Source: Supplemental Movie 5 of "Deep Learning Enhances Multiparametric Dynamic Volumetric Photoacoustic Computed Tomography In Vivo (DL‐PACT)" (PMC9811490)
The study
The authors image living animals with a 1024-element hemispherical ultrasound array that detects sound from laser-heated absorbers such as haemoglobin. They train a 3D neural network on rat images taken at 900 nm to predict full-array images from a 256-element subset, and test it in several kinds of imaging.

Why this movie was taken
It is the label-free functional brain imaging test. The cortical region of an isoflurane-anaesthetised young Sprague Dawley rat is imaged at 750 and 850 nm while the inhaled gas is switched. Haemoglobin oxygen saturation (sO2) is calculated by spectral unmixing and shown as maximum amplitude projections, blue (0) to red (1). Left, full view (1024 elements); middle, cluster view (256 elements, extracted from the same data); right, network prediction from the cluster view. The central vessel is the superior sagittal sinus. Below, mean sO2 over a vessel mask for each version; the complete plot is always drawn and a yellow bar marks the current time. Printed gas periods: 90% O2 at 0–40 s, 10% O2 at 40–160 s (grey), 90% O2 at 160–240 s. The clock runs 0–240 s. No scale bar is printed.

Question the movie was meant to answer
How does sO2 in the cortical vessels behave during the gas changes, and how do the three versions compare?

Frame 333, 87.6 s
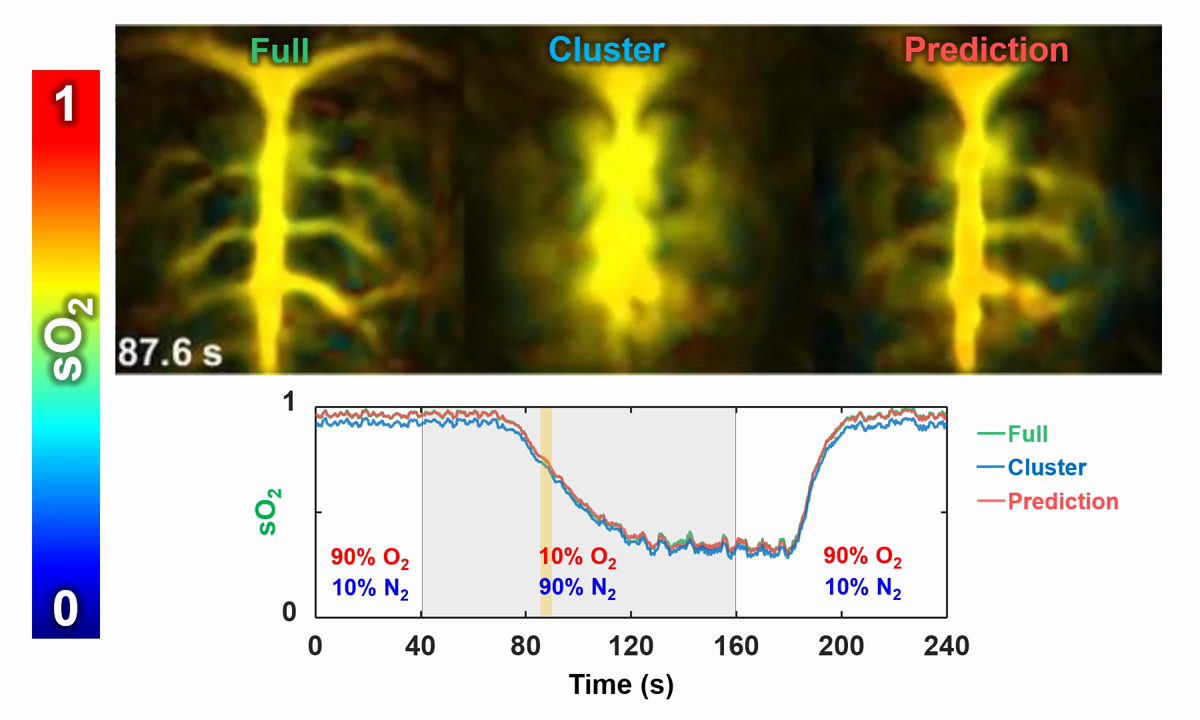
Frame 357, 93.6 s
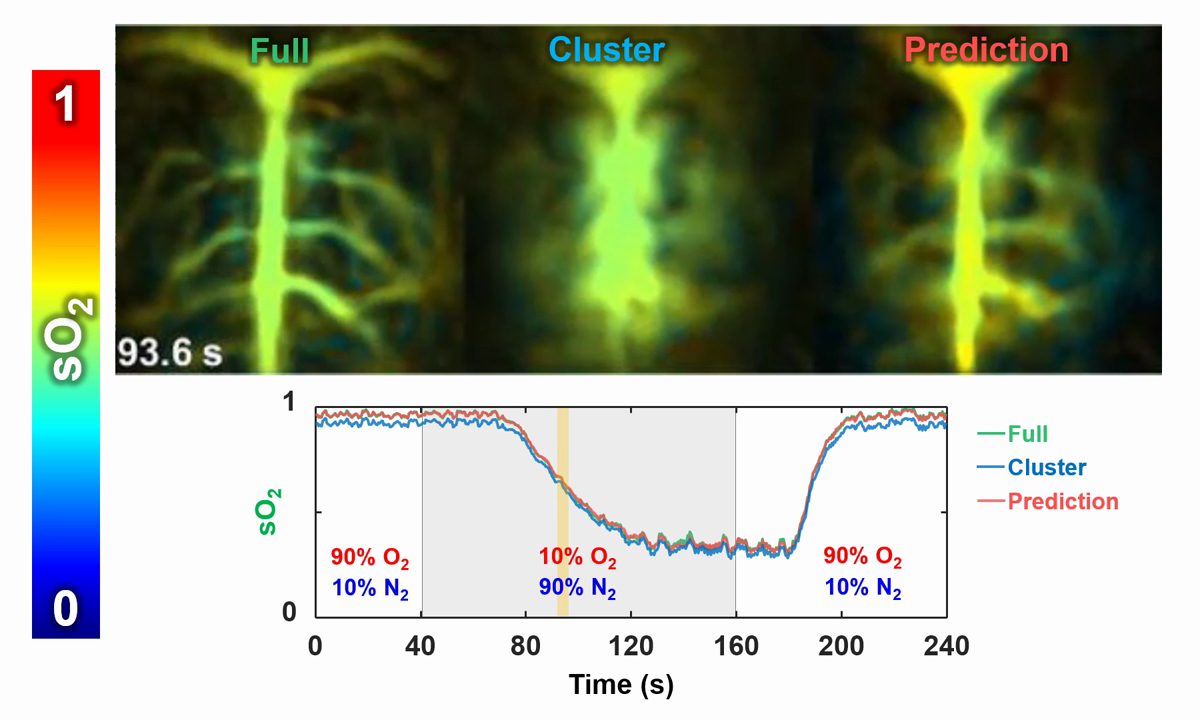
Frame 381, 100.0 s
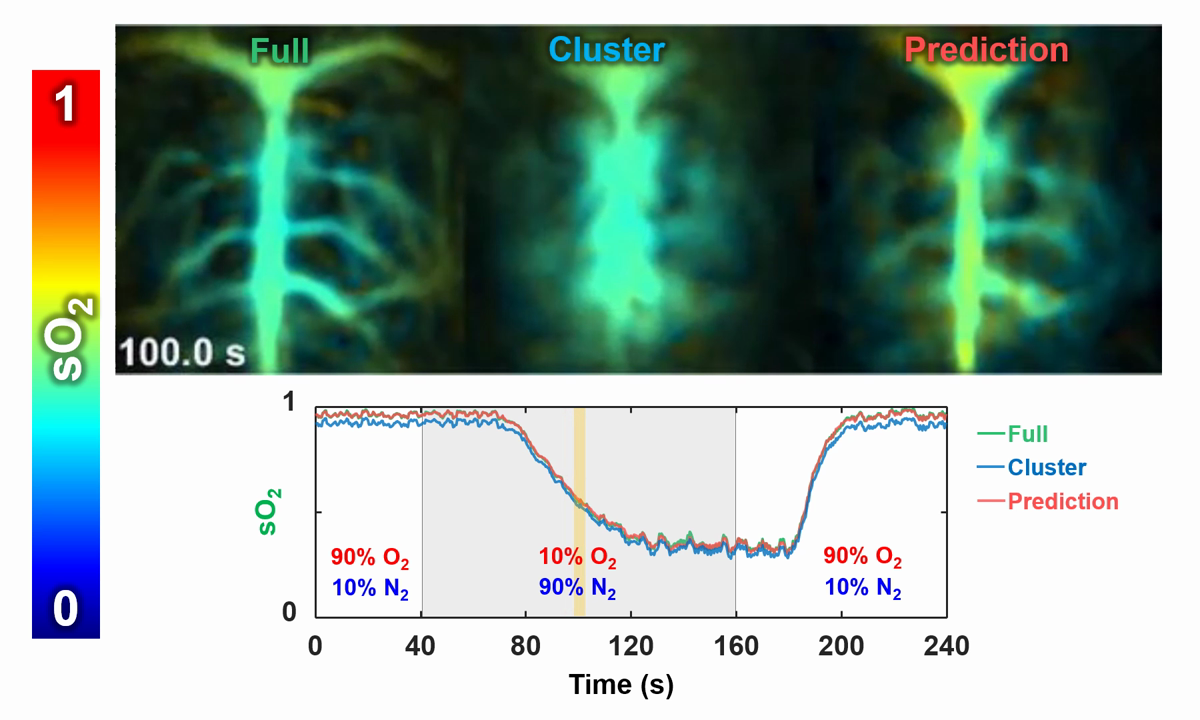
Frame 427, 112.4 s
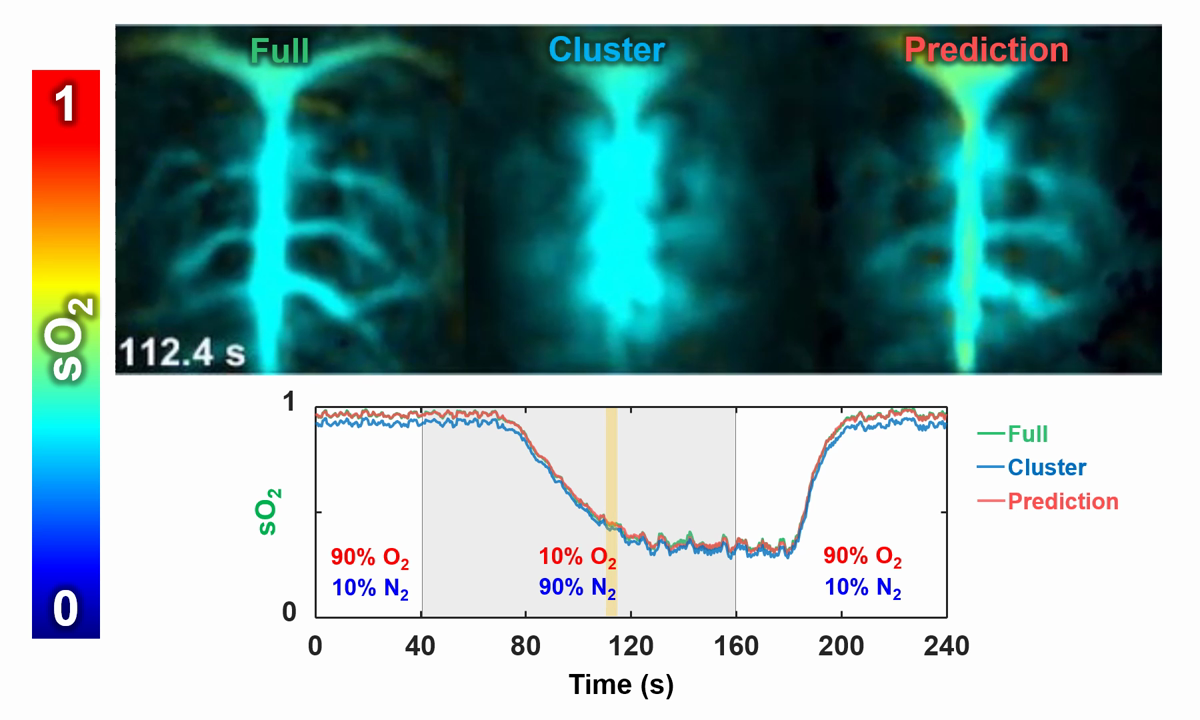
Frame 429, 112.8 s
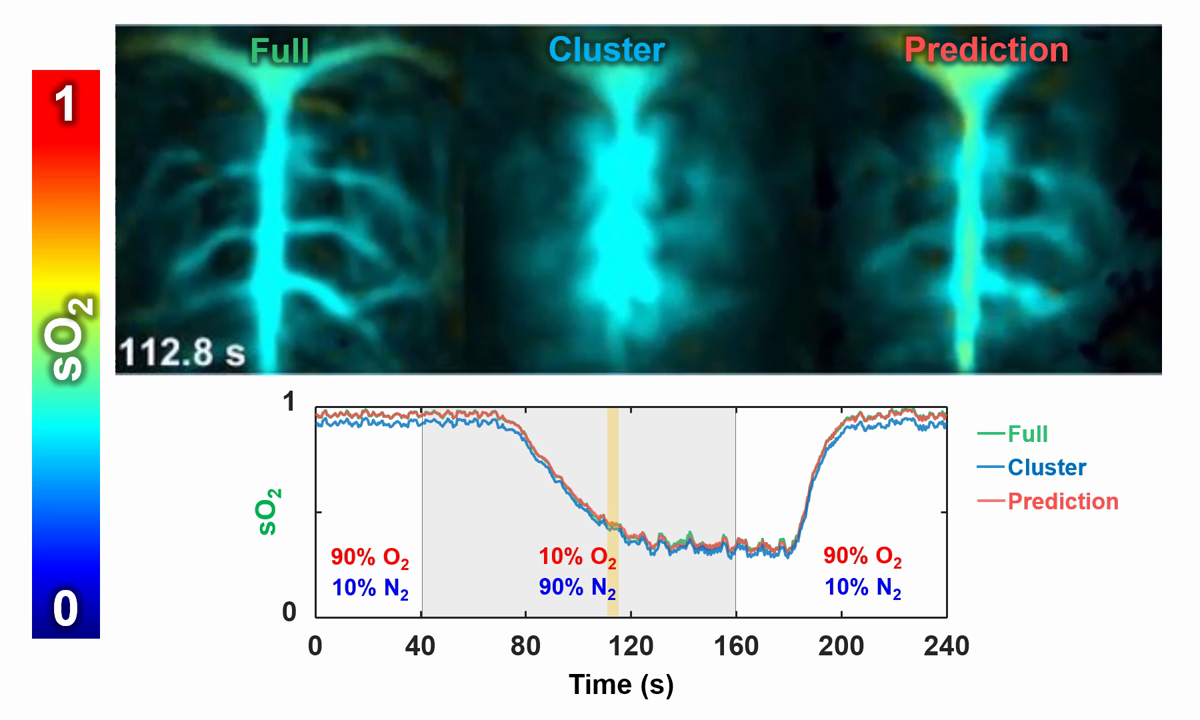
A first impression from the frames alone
A faint streak stays better oxygenated than every vein and recovers early: a possible label-free arterial input. Seen: the streak is hard to distinguish at baseline, where everything reads high. It stands out above the veins from about 87 s, falls with them but stays higher into the plateau, then is already raised at 185.2 s while the mid-sinus remains at the display's lower limit. Small specks near the first tributary pair also read high at about 100-112 s. Inference: an artery should stay above the veins during hypoxia and lead on reoxygenation, and this structure does both. If so, the hypoxic challenge exposes arteries by separating their sO2 from venous sO2, giving an arterial-venous difference in the same volume. A weak signal with a positive unmixing bias would also stay high.

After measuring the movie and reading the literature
A faint vessel-like streak stays redder in hypoxia
While one rat breathed low oxygen, a short faint line beside the brain's main surface vein read more oxygenated than the veins and regained its colour first, as an artery might, but the tests that would show it is an artery cannot be run on this movie.

What cannot be tested comes first. The movie gives a projection, in colours, of already unmixed data: no depth, no single-wavelength signals, no heartbeat sampling, no dye. Arterial identity therefore stays an inference from one streak in one animal.

An artery lies upstream of the tissue, so in hypoxia it should stay above the veins and on reoxygenation it should lead them. The first half is seen. The streak, a short filament beside the sagittal sinus near the confluence, decodes like the veins at baseline but reads 0.69 against 0.50 in the mid-sinus at 100 s, and 0.63 against 0.44 at 185 s. Weak signal alone does not explain this: an adjacent patch of the same brightness follows the veins, 46 of 60 streak pixels exceed the 95th percentile of 2246 brightness-matched pixels, and 0 of 934 same-size boxes elsewhere reach its level.

The second half is weak. The vein colours stop at about 0.435 although the plotted mean goes to about 0.32, so the veins seem to recover later than they do. A higher level also crosses any threshold sooner on the rise. Comparing fall and rise at equal sinus level, the streak leads the mid-sinus by 1.2-1.3 s, tributaries by 0.6-0.8 s and a left peripheral patch by 1.7 s; 92 of 934 boxes and 450 of 2246 matched pixels lead as much as the streak. Its early colour change is mostly the level offset.

Other results also count against it. The cluster panel, from 256 of the same elements, reads like background at the matched place, and so does the prediction; blur could explain this, but so could a full-view reconstruction feature. A patch near the mirror position hints at paired anatomy, but only 7 of its 28 pixels exceed the matched 95th percentile. The left transverse-sinus tip, where a vein is expected, is nearly as high, so 'above every vein' is too strong. Movie S1 cannot test it.

The source paper reports vessel-averaged traces, with no arterial comparison in the passages read; Fig. 4 and Fig. S15 do not show the streak. Fig. 4 and Methods also disagree with the movie's timing. Separate arterial and venous responses to hypoxia are known from mouse cortex (PMC9110749).

Verdict: the streak is real in the pixels and exceptional in level, not in timing. Artery is the leading explanation at about 42%, with reconstruction bias (32%) and an extracranial vessel (20%) open. Unclipped 3D data with depth would decide.

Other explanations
1) Unmixing or reconstruction bias in a weak voxel (negatives removed, median filter, projection depth), about 32%. For: absent from the cluster panel; many dim patches hold implausible green-blue colour at baseline and orange fringes in recovery; 46 of 2246 matched pixels read as high. Against: brightness alone does not produce it (0 of 934 boxes); filament shape; a fixed monotone bias cannot open a fall/rise loop, although the loop is small and common. 2) Scalp, skull or meningeal vessel with well-oxygenated blood, about 20%. For: imaging is described as noninvasive with only hair removal; the transverse-sinus tip behaves alike. Against: nothing decisive. 3) Side lobe or mirror artefact of the sinus, about 6%. For: a weak patch at the mirror position. Against: it should carry the sinus's colour and timing, and does not.

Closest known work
Nearest: PMC9110749 (opened): photoacoustic microscopy of mouse cortex; arteries and veins told apart by sO2 and followed separately in systemic hypoxia, venous sO2 falling 85%, arterial 70%. Same principle and sign; differs in species, microscopy, arteries already distinct at normoxia, N = 4. What is left as new is only a single unidentified candidate in rat tomography that becomes distinct during the gas change. Others opened, passages only: PMC12627095, 3D tomography with venous sO2 recovering after anaesthesia while the azygos anterior cerebral artery stays high; PMC7873071, rat-brain tomography with named arteries and hypoxic challenge; PMC12767131, related 1024-element study with the same rat gas protocol, mean traces; PMC4857106, rat hyperoxia. PMC10402205, mouse stroke, not close.

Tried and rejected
Low brightness alone: rejected as sufficient. Label or colour bleed: rejected by position and zoom. Arterial lead of several seconds: reduced to 1.2-1.3 s once level is removed, and not unusual. Bilateral pair: demoted, 7 of 28 pixels. 'Above every vein': not so, since the left transverse-sinus tip is nearly as high. Plateau ripple correlation of streak and plot: 0.25 at zero lag, about 0.5 at 2-4 sample shift, from a contaminated curve extraction, not used. The first plot extraction by colour was sparse, so the 0.32 plateau is approximate. Heartbeat: not testable.

